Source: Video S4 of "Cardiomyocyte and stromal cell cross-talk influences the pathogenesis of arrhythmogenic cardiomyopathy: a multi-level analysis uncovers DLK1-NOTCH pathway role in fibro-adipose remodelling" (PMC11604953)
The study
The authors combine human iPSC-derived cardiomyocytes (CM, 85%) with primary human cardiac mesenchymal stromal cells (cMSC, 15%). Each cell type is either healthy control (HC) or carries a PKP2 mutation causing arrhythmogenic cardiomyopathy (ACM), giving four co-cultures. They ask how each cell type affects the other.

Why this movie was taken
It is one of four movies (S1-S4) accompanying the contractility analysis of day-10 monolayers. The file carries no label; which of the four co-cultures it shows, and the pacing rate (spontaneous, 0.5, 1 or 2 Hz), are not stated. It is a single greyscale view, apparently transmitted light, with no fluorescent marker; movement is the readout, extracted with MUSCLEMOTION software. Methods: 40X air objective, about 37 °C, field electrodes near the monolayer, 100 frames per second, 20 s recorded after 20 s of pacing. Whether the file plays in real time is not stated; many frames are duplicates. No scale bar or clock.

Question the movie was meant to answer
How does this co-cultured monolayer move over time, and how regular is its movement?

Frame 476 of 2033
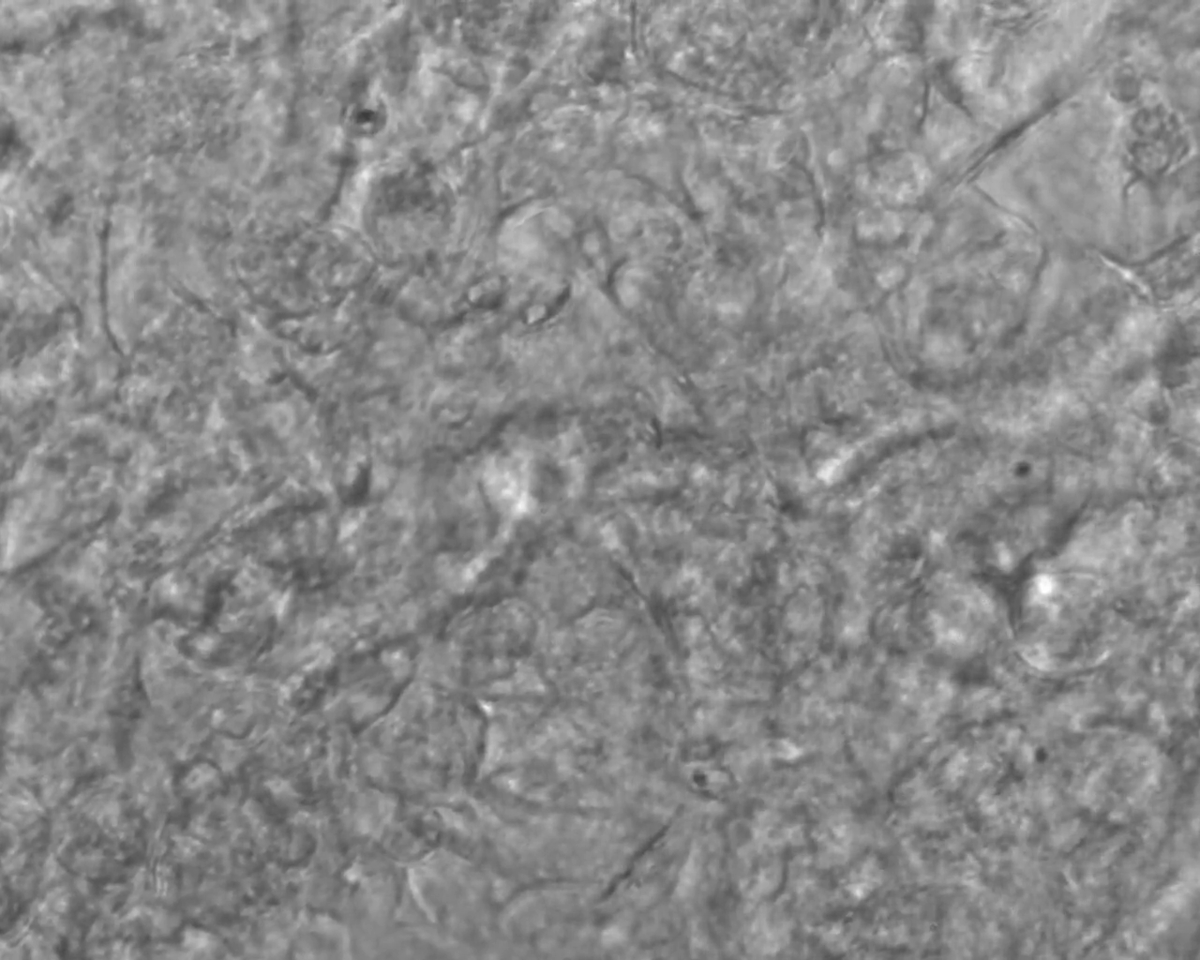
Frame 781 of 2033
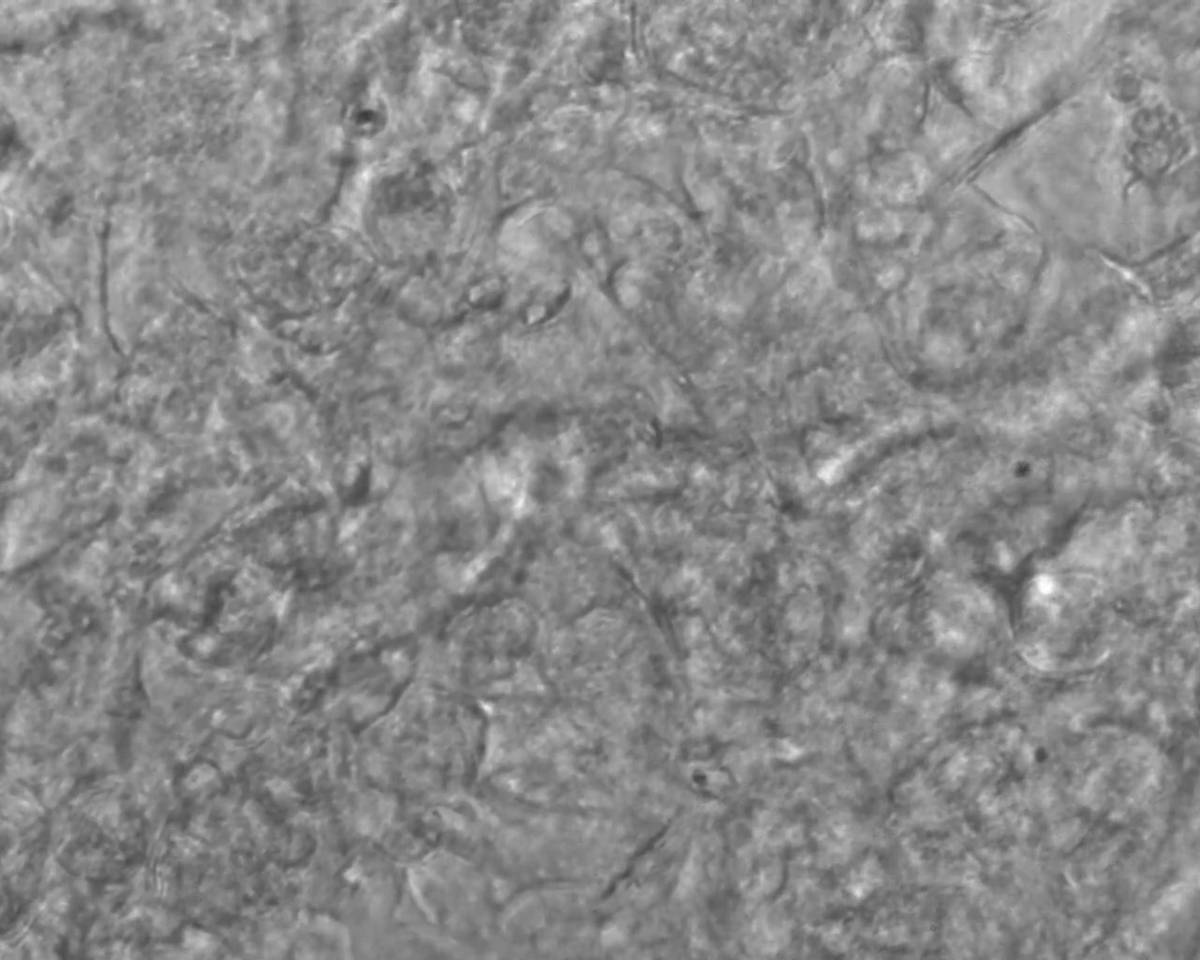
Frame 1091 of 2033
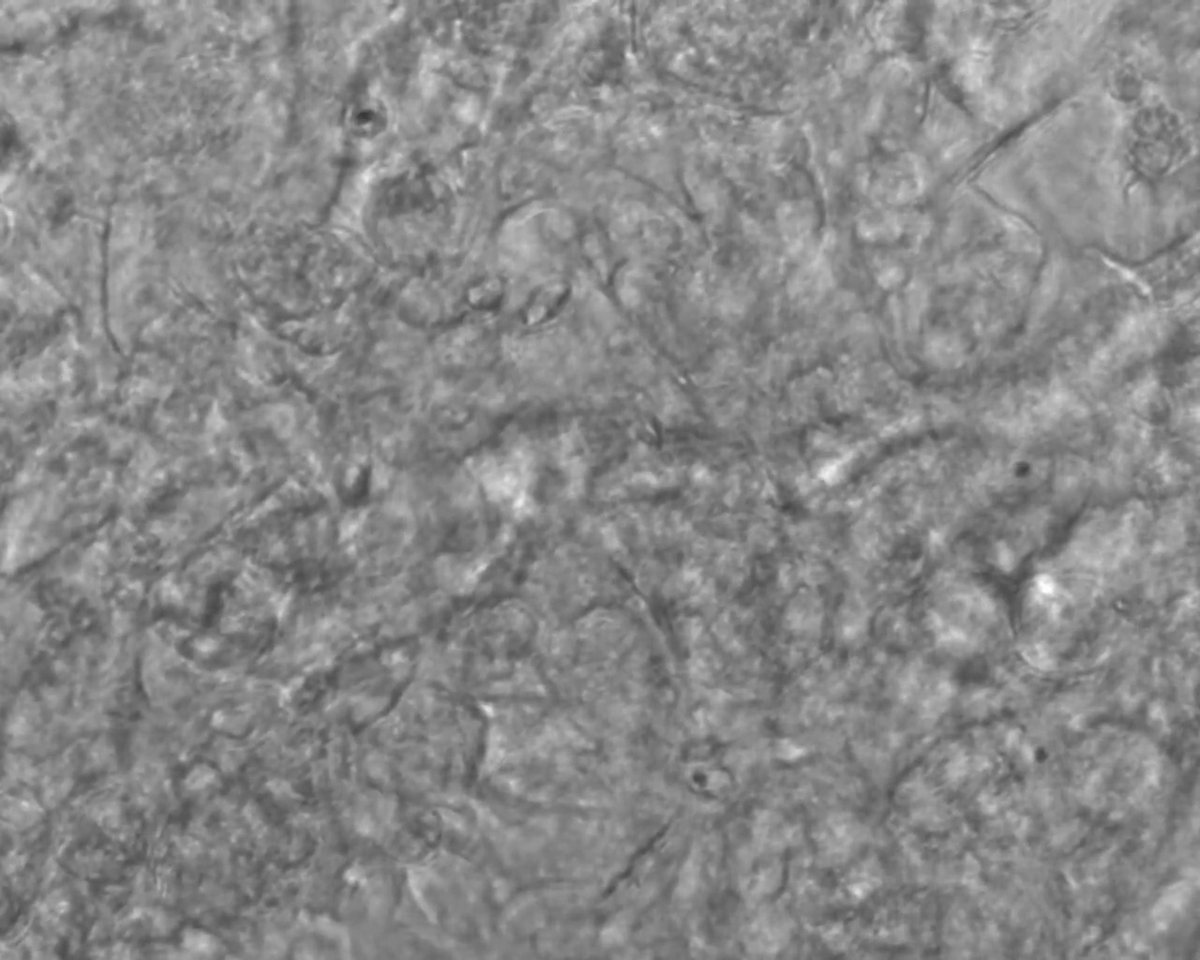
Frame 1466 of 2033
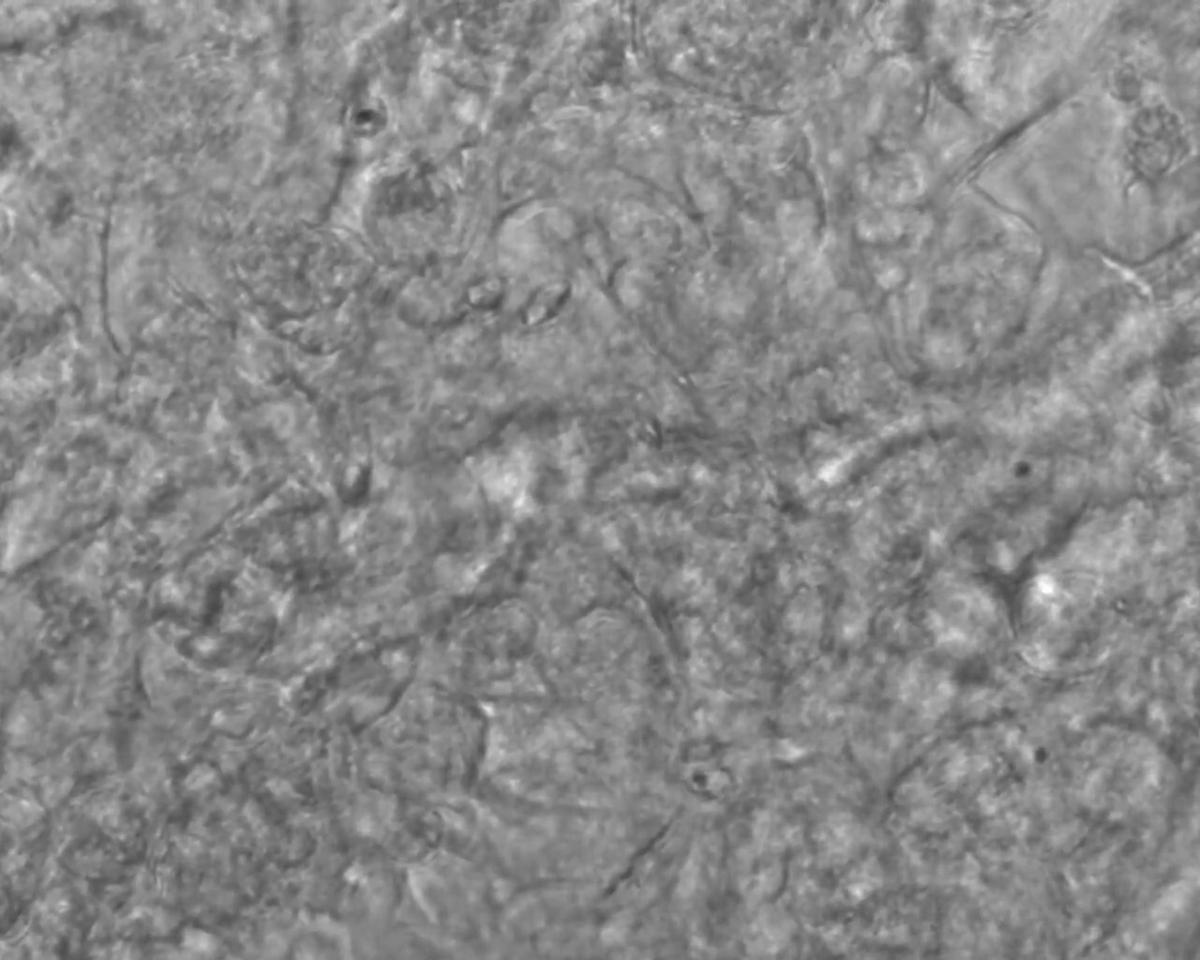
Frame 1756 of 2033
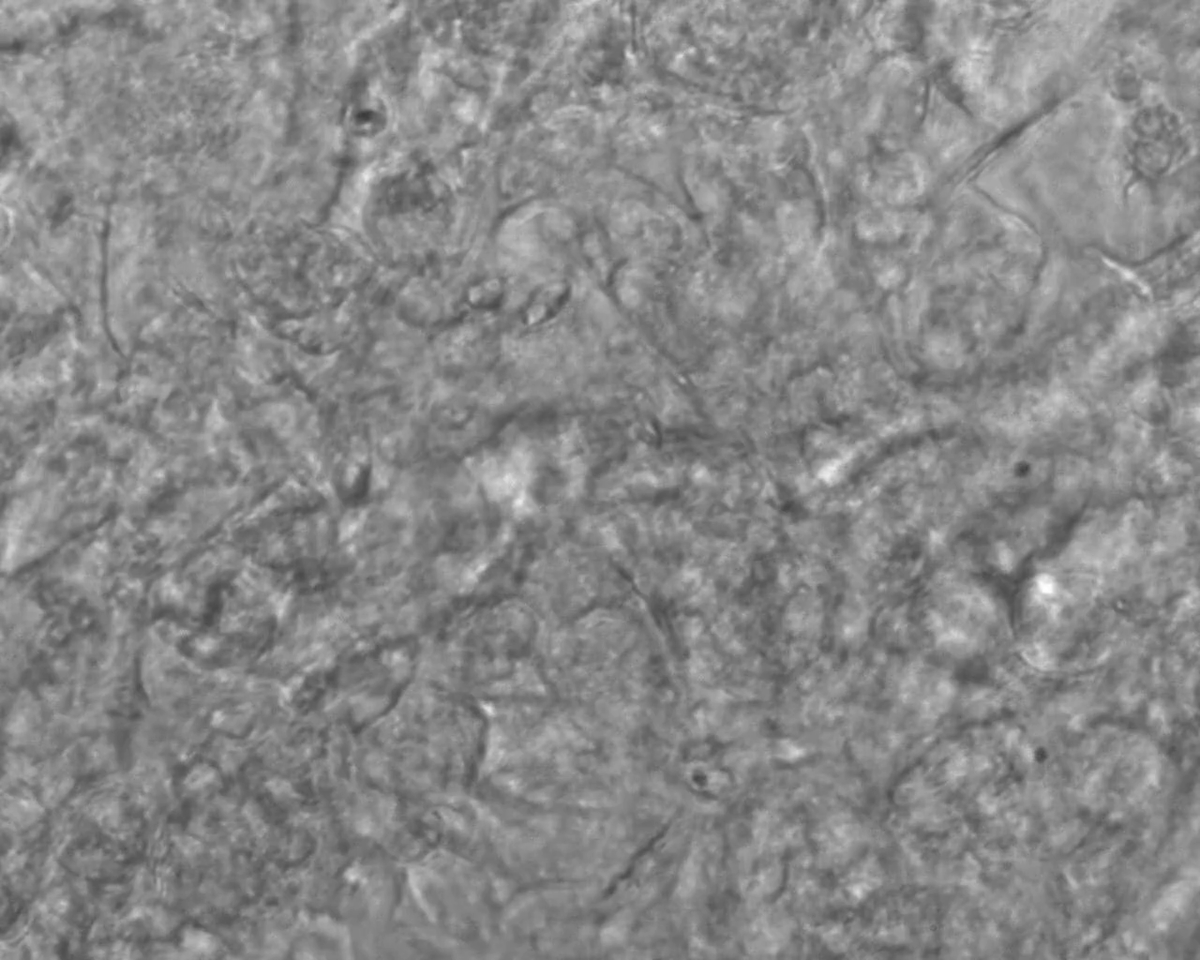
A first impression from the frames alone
The monolayer switches within one recording from single beats to a stable paired beat that never reverts. Frames: the first four beats are single. Isolated doublets occur in the beats starting near 408 and 707. From about 899 every main contraction is followed by a second pull in the same tissue and direction, to the end of the file. By the notes, the three companion movies show one contraction per cycle. Established knowledge: aftercontractions can arise from spontaneous calcium release or afterdepolarisations, and paired beats can also come from re-entry or a second pacing source. Inference: the sheet passes from an intermittent to a locked two-contraction state, so averaging over 20 s would mix two regimes and hide the transition. Genotype and pacing are unknown, so this cannot be assigned to mutant PKP2.

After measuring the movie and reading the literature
"Aftercontractions" keep the pacemaker's time; first beats do not
In this one recording of a heart-cell sheet, the second pull of each late pair, which the paper labels an aftercontraction, recurs with the precision and period of the external 1 Hz stimulator while the first, larger pull wanders, so the second is probably the paced beat and the first the extra one.

What cannot be tested comes first: no stimulus trigger, voltage or full-rate camera data are available, so stimulus times are inferred from movement.

A heart-cell sheet driven by a stimulator should contract once per pulse. Here the first four contractions are single, two isolated doublets follow, and from about frame 895 all 12 contractions have a second pull, across the whole field. The first reader's observation is correct, and already published: Figure 3A plots the same sequence for the 1 Hz culture with both cell types mutant and labels it aftercontraction. None of the three companion movies shows paired full contractions.

What the plot does not reveal is which pull obeys the stimulator. A triggered aftercontraction should inherit the irregularity of the beat before it. Instead, 10 of 11 intervals between second pulls are 99.1-99.8 frames, and the exception spans a jump where about seven frames are missing. Before that jump, first pulls vary about seven times more. This holds for six level-crossing measures and a template fit, and is larger than any error from seeing only every fourth frame. The three companions contract every 99.56-99.61 frames, practically the interval of the second pulls.

The best reading is that late second pulls are paced beats and the larger first pulls are the sheet's own, premature beats. The early part fits less firmly. The sheet then beats every 92-97 frames, so pulses should land progressively later after each own beat, until one finds recovered tissue and adds a doublet. The two doublets do have the two largest calculated delays of nine, for six of six clock settings, but chance alone would give this 1 time in 36. After both, the next beat is timed from the second pull. Later the interval before the next own beat shortens to about 61 frames, and each pulse captures. The paired state is thus not fixed: its delay grows from about 28 to 38 frames.

Several results count against the early account. Those doublets sit five frames off the later clock, and a simple simulation misplaced them. Whether the extra beat is automatic or calcium-triggered is open. A small loss of sharpness accompanies the switch, so raised baseline and focus change are not separated.

Competition between a clock and an automatic oscillator is known, including in human stem-cell cardiomyocytes, and the source paper itself lists override of pacing by spontaneous firing as a separate class. What is new is narrow: this representative trace probably belongs there, at least partly. One recording says nothing about frequency or genotype. The original stimulus record would settle it.

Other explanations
1. Aftercontraction (EAD or DAD) triggered by the preceding beat, the paper's label: about 13%. For: smaller pull on the falling phase, in an ACM culture; both early doublets are off the later clock. Against: independent triggering adds jitter to that of the trigger, yet seconds have 1/57 of the interval variance; 0 of 5000 shuffled couplings gave an SD as small. It would survive only if the delay compensated each first beat exactly.
2. First beat paced, second from another pacemaker or re-entry: under 5%. Against: firsts come at 92-97 frames early and 98.3 later, never on the 99.6 period.
3. Late FIRST beats are calcium-triggered after the paced beat, rather than automatic: open. This keeps abnormal calcium release possible, but for the other member of the pair; the movie cannot decide.
4. File artefact producing the doublets: under 3%. One loss of about 7 frames is shown, others cannot be excluded in rest phases; lost frames cannot create a second contraction, and Fig. 3A shows the same pattern.
5. Focus change or disturbance accompanying the switch: sharpness falls 128 to 122 and mean brightness about 1 grey level between frames 809 and 1085, with about 1 px residual displacement. This may be the sheet or the optics; not separated. It does not explain the timing.

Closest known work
Nearest opened: PMC12900431 (passages), hiPSC-CM spheroids under periodic optogenetic stimulation: phase resetting, entrainment patterns, and a parasystole model with refractory period and varying coupling. Same: an external clock competing with an automatic human stem-cell cardiomyocyte oscillator. Differs: known stimulus times, voltage imaging, no PKP2 or stromal cells, no aftercontraction scoring.
PMC11604953 (source, opened): plots the trace, calls the second pull an aftercontraction, counts override of pacing separately.
PMC5072719 (opened, passages): paced CPVT hiPSC-CMs with stimulus marks showing diastolic calcium waves and triggered activity; the marks allow extra and paced events to be told apart.
PMC5805275 (opened, passages): MUSCLEMOTION; passages seen do not address this.
PMC8497808 (abstract only): modelled calcium dysregulation with PKP2 loss.
Left as new: only the re-timing of this published trace.

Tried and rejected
Block phase correlation failed on a library argument; replaced by optical flow and block projections. Doublets confined to one region: rejected, 20 of 20 blocks. Regularity of the seconds as a product of sampling every 4th frame: rejected. Fixed-interval simulation: failed to place the early doublets. Principal-component onsets in the companions were noisy (SD about 1 frame); period re-measured by whole-cycle alignment. The r = -0.99 correlation was withdrawn as evidence. Eight literature searches: no title or abstract describes re-timing aftercontractions against the stimulus; this does not prove absence. Origin of activation in first versus second pulls: not tested, sampling too coarse.

